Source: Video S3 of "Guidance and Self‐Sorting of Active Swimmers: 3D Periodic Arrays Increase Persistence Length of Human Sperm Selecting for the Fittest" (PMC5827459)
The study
The authors combine computer simulations and experiments to design a flow-free channel filled with periodic pillars (SPARTAN), and test how pillar spacing affects the swimming and sorting of human sperm from raw semen.

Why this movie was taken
It is one of five experimental movies, one per pillar spacing; this one is probably the 22 × 26 µm array. Unsorted human semen was loaded at the inlet of a channel pre-filled with sperm washing medium and incubated at 37 °C. The PDMS channel is 50 µm high, with pillars 10 µm in diameter (the rings in the image). Bright field, 10× objective, no fluorescent marker. The thin dark lines are sperm tracks drawn over the image; motility was analysed with the ImageJ CASA plugin. Recording was at 10 frames per second for 10 s (100 frames); the printed clock runs from 00:00 to 10:00 s. Scale bar 50 µm. Single panel; the inlet and outlet directions are not labelled.

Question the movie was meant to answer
How do sperm move through a pillar array of this spacing, and what shapes do their paths take?

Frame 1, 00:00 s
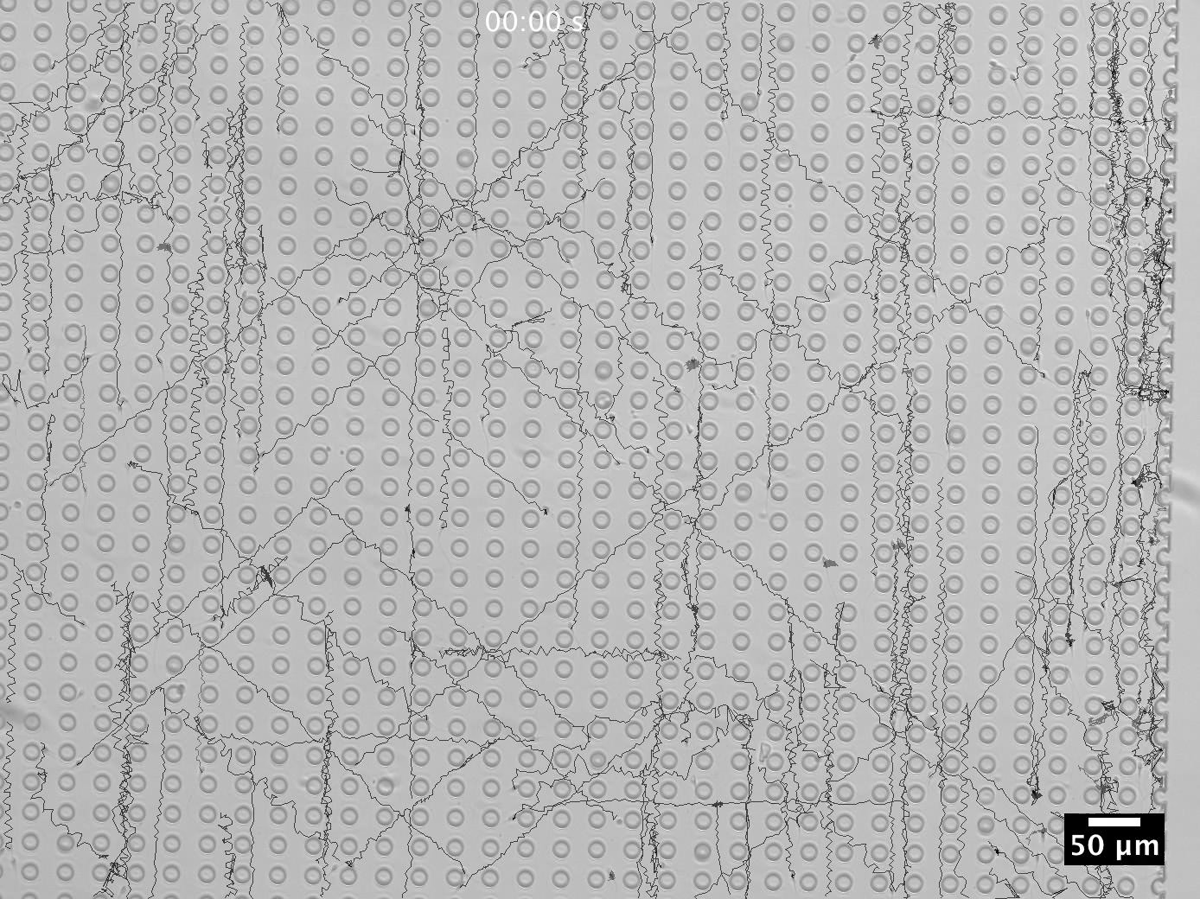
Human sperm swim here through a still, shallow chamber, each driven by a beating flagellum powered by dynein motors sliding its microtubules. At this scale viscosity dominates, so a cell stops almost as soon as its beat stops. Sperm are known to gather at and follow surfaces through steric and hydrodynamic contact, and the pillars offer repeated surfaces that could redirect or guide them. With no imposed flow, progress depends on each cell's own motility, and the experiment asks whether this spacing holds sperm on straight, persistent courses.

The tracks are already drawn at time zero, so they probably summarise the whole recording. Beneath them the sperm show as faint oval heads with trailing tails, and most point the same way along the lanes between pillar columns. Many tracks run long and nearly straight in those lanes, parallel to the closer pillar spacing. Others cross diagonally, and a few travel across the columns, so the array seems to favour certain headings without confining every cell. The zigzags fit side-to-side head movement, though 10 frames per second is probably too slow to resolve each beat. Compact knots suggest cells that are held in place, as expected in unsorted semen. Tracks crowd along the scalloped side wall, consistent with boundary-following.

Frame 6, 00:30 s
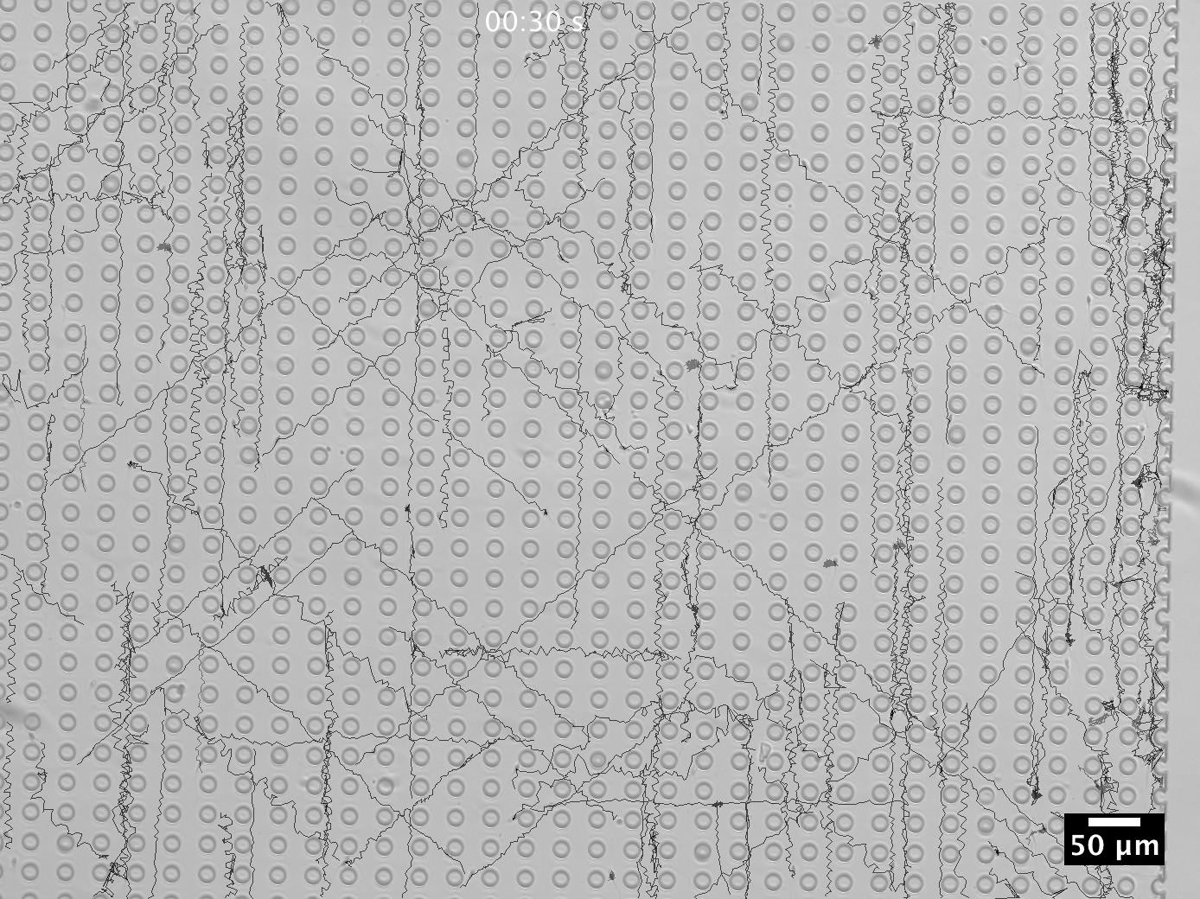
The sperm are swimming almost as one stream. Over this half second, about 95% of the moving cells advance the same way along the channel, and a typical cell gains roughly 10 µm, or half a pillar spacing, which is about 20 µm/s. The printed clock steps by six per frame, so at 10 frames per second 00:30 is 0.5 s. This is slower than the roughly 50 µm/s reported for human sperm in another study at the viscosity of water (PMC4031982). Zigzag lateral motion and repeated brushes with pillars could lower net speed here, but a difference between samples could do the same.

The drawn tracks do not lengthen because they cover the whole recording, while the faint heads move along them. A shared heading is expected if these cells entered from one end and kept going, but a weak flow or chemical gradient could also align them. The dark knots beside some pillars belong to the drawn tracks. Several enclose a sperm that wags about one point with its tail still beating, so their fixed position says nothing about whether the fluid is still.

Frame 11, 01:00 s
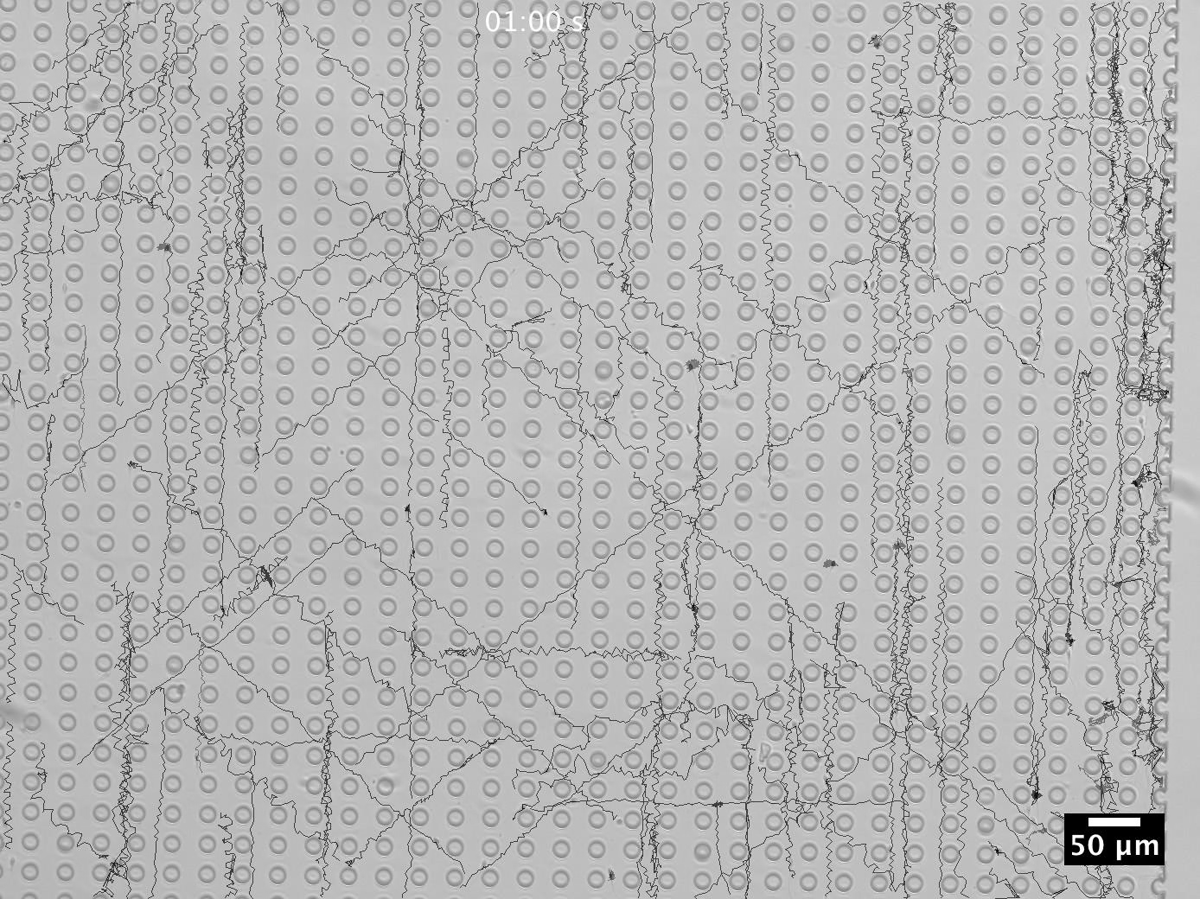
The sperm keep moving together: nearly all of the moving cells advance the same way during this half second, again at about 20 µm/s. Most stay in the lane or on the diagonal they already occupied, and none in the open array makes a clear sharp turn.

The drawn paths can now be read as courses of real cells. One lane path of about 250 µm belongs to a single sperm that takes the full 10 s, a net speed near 26 µm/s and within the progressive range for human sperm. That requires a sustained beat and no reversal, so this cell kept its heading past more than ten pillars. Open lanes may help by letting glancing contacts correct small deviations, although a sperm that happened to start parallel to the lane could leave the same track. A few sperm do not advance and swing their heads about fixed points while their tails beat, so loss of progress here need not mean loss of beating.

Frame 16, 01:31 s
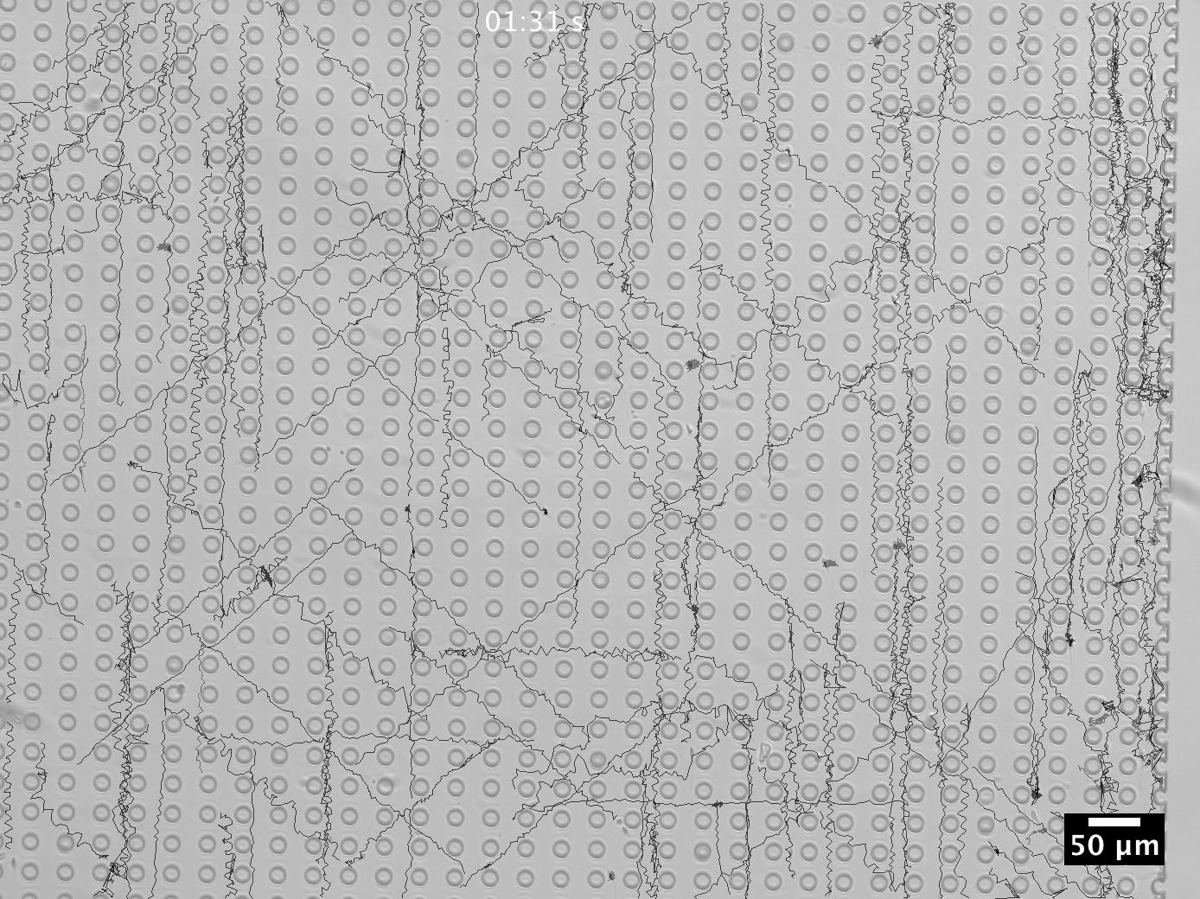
The diagonal sperm hold their oblique courses through this half second while the lane swimmers keep to theirs, so the array appears to carry several steady headings at once. Diagonal cells travel in both mirror-image directions at about 41° from the axis of the wider spacing, close to the 40° lattice diagonal of a 22 × 26 µm array. Diagonal swimmers therefore follow oblique lanes rather than arbitrary headings, and both sets still advance toward the same end of the channel.

With these dimensions, clear gaps are about 16 µm in the straight lanes between columns, 12 µm in the lanes across them and 7 µm in the oblique ones. A human sperm head, typically about 3 µm wide, fits them all, but its side-to-side swing and the beating tail have most room between columns, where most cells swim. Pillar contacts could thus turn off-axis cells into a few open directions, though entry angle could also contribute.

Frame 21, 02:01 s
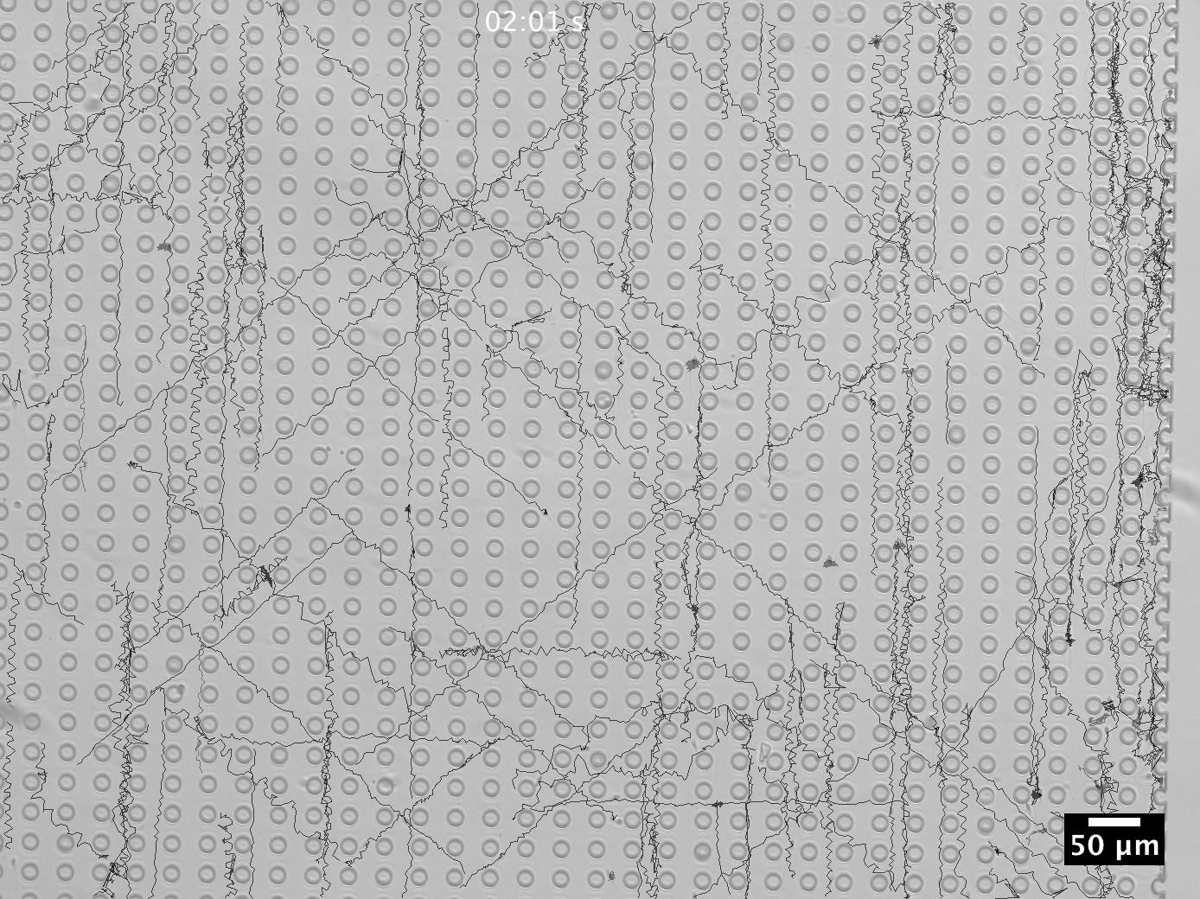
The sperm swing their heads from side to side as they advance, and by very different amounts in lanes of equal width. Across tracked lane swimmers the swing ranges from about 2.5 to 6 µm peak to peak. Because these cells share the same channel width, that spread probably reflects differences in flagellar waveform or in how the head rolls, although sampling at 10 frames per second can distort it. Progress continues at about 20 µm/s, nearly all one way.

Along the scalloped side wall, sperm collect and many stop advancing, their heads set into the small recesses and their tails trailing into the channel. Other sperm swim past them along the wall. The tangled tracks there therefore combine passers-by with cells that are trapped, and they are not simple boundary-following. The printed scale bar would make the pillars and spacings about a third too large for this array, so the sizes and speeds here are taken from the 22 × 26 µm lattice.

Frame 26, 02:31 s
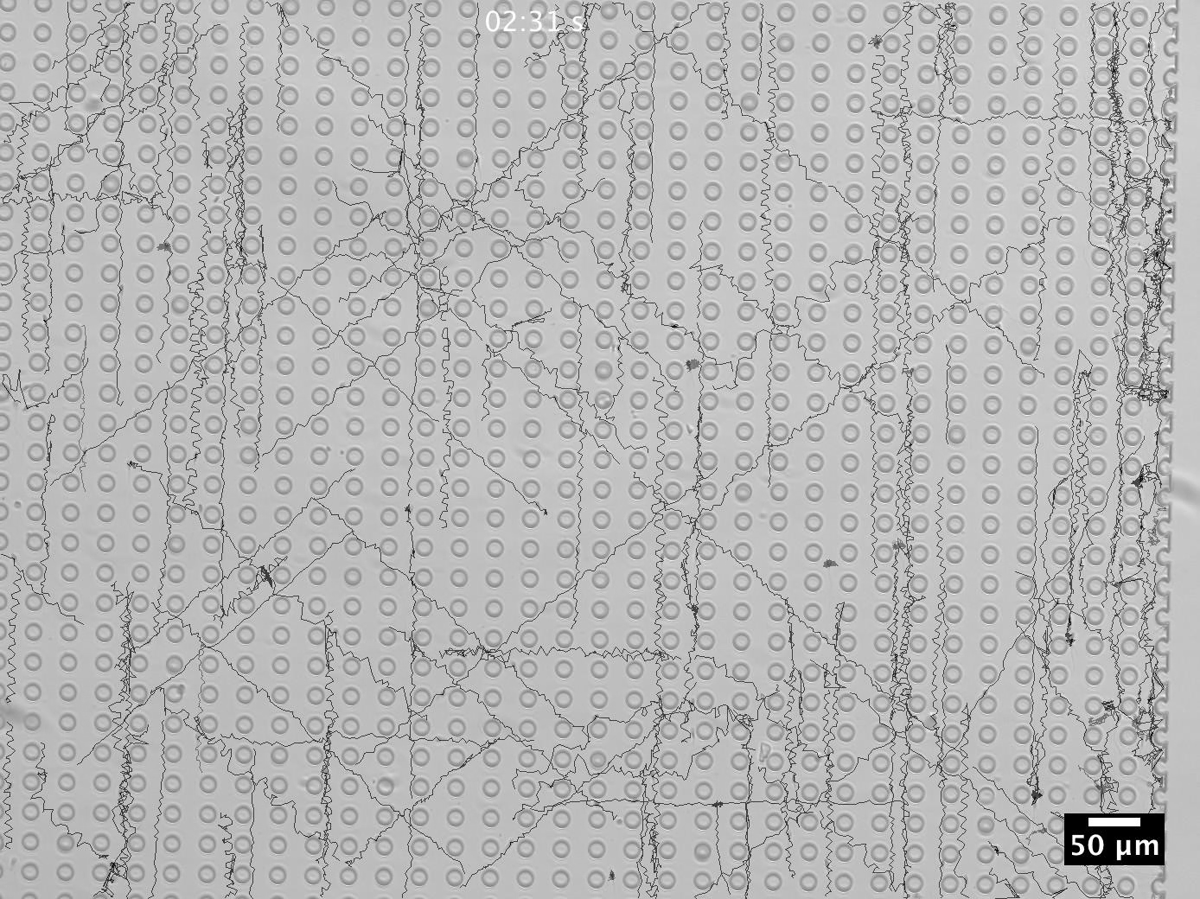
One sperm in the open array breaks free. Until about 02:20 its head has jittered by only a couple of micrometres beside a pillar, and now it begins to move off along a lattice diagonal. A cell that can leave under its own power was never immotile: its flagellum was working while something, probably the pillar or the glass, held it. A small change in head angle or a lost adhesive contact could have released it, and neither can be seen.

Elsewhere the stream continues at about 20 µm/s. Some diagonal swimmers follow nearly straight courses, but others, in the half of the array nearer the side wall, climb like a staircase, with short runs along a lane alternating with sidesteps between pillars. A smooth diagonal fits a cell holding its heading through aligned gaps. A staircase would fit repeated deflection, with a pillar turning the head and the flagellum then driving the cell along the new direction until the next contact.

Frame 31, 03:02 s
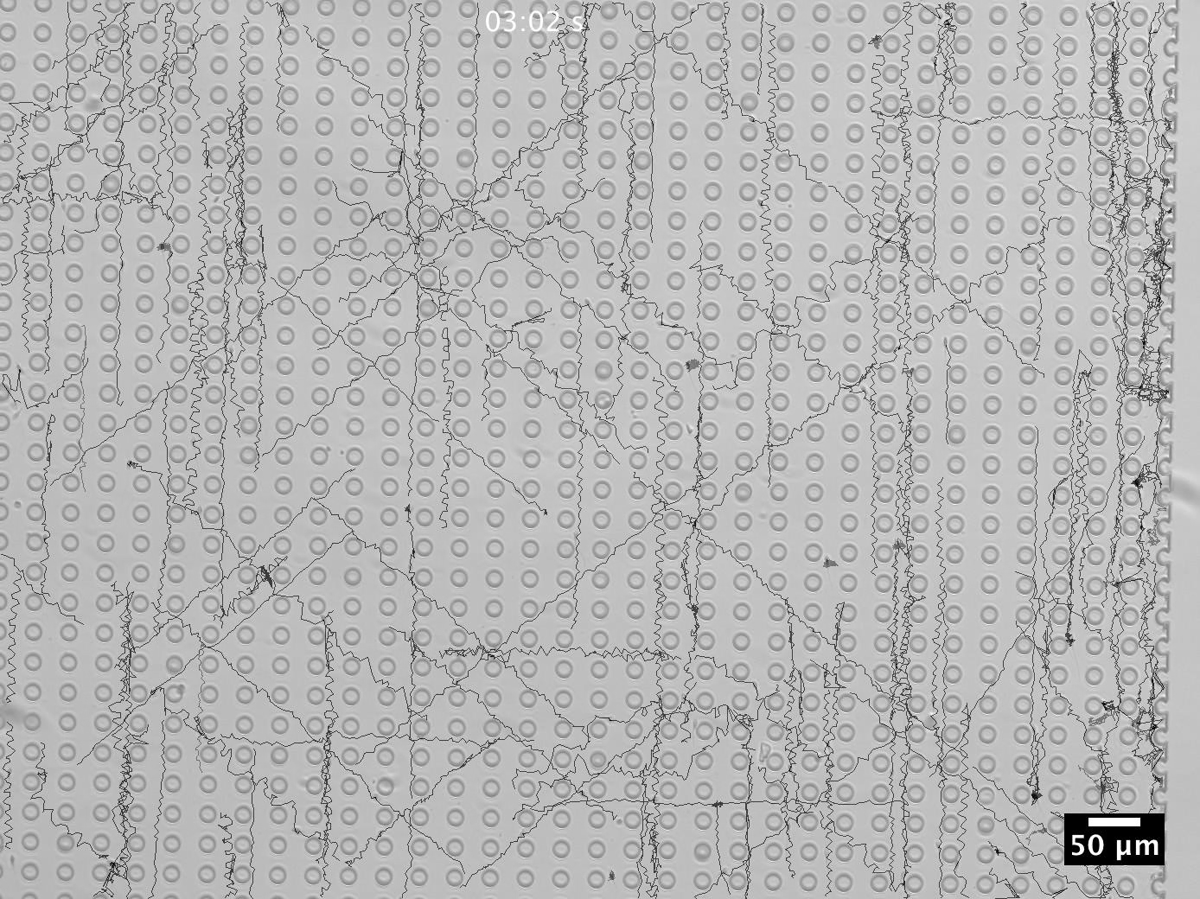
A sperm is stopped by a pillar. It has swum about 75 µm along one lane, close to the pillar flanks, at roughly 25–30 µm/s. At about 02:40 its head comes to rest against a pillar face and stays there. The cell was progressing well until contact, so the arrest is more likely a mechanical or adhesive capture than a failed motor. Meanwhile the sperm that came loose moments before keeps swimming away on its diagonal, so capture in this array can be reversible.

Near the scalloped wall, the sharp hairpin in the drawn paths has a simpler origin than a U-turn. Two sperm now swim along that same lane in the same direction, one behind the other, and the two limbs of the hairpin follow their separate courses. No sperm in the open array makes a sharp reversal in this half second.

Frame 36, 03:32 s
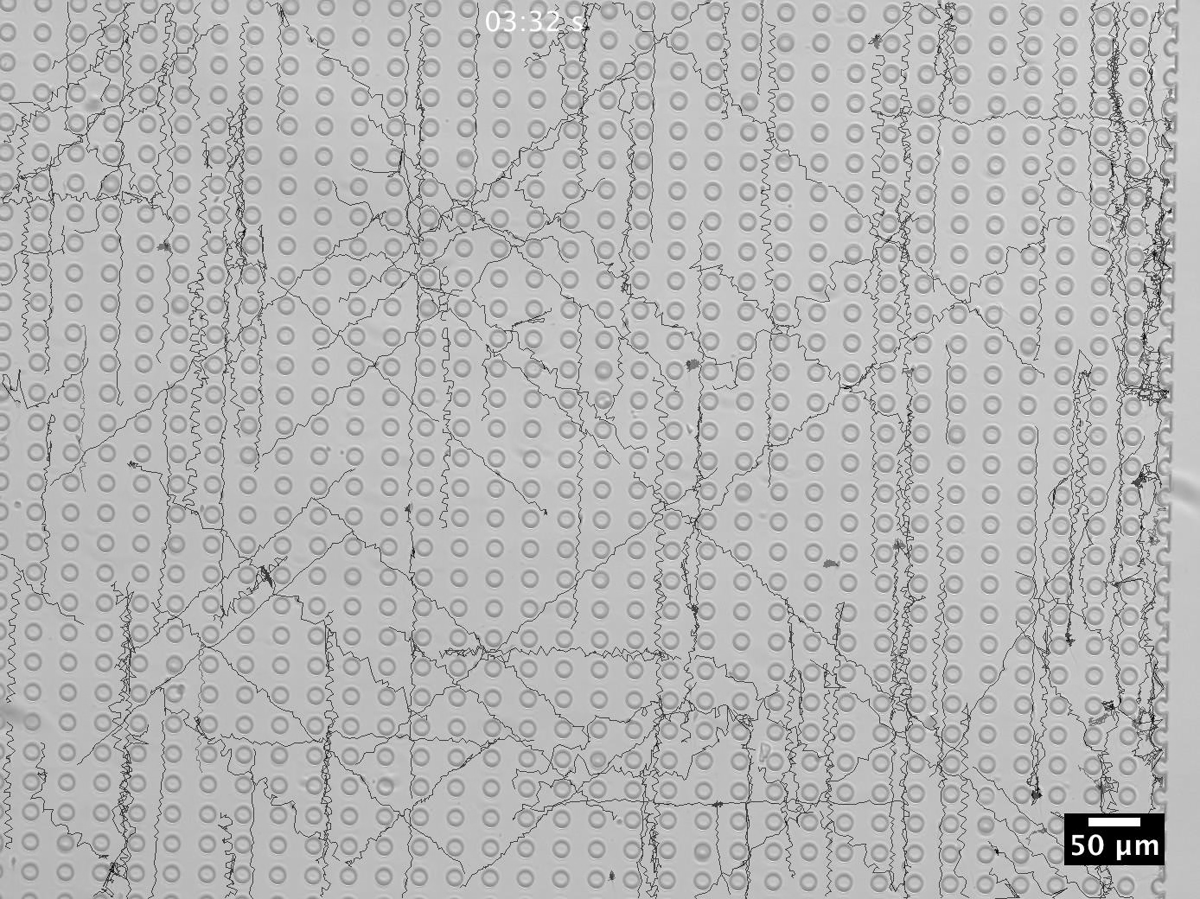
The newly captured sperm stays against its pillar while the released one swims on along the diagonal at roughly 20 µm/s, so adjacent cells in the same array can lose or regain progress within seconds. The stream around them continues, nearly all one way.

Two of the finished lane paths near the scalloped side wall run into compact dark knots. A sperm is held at each, swinging its head about a fixed point while the tail beats, so these knots record cells that are working but not progressing. The tracker appears to have joined a passing lane swimmer to one of them, so the path leading in does not prove that the held cell arrived along it.

Another sperm, among the diagonal paths, had faded and now darkens again as it moves between pillars. It has probably swum out of the focal plane and back, as a chamber several times deeper than a sperm head is wide would allow.

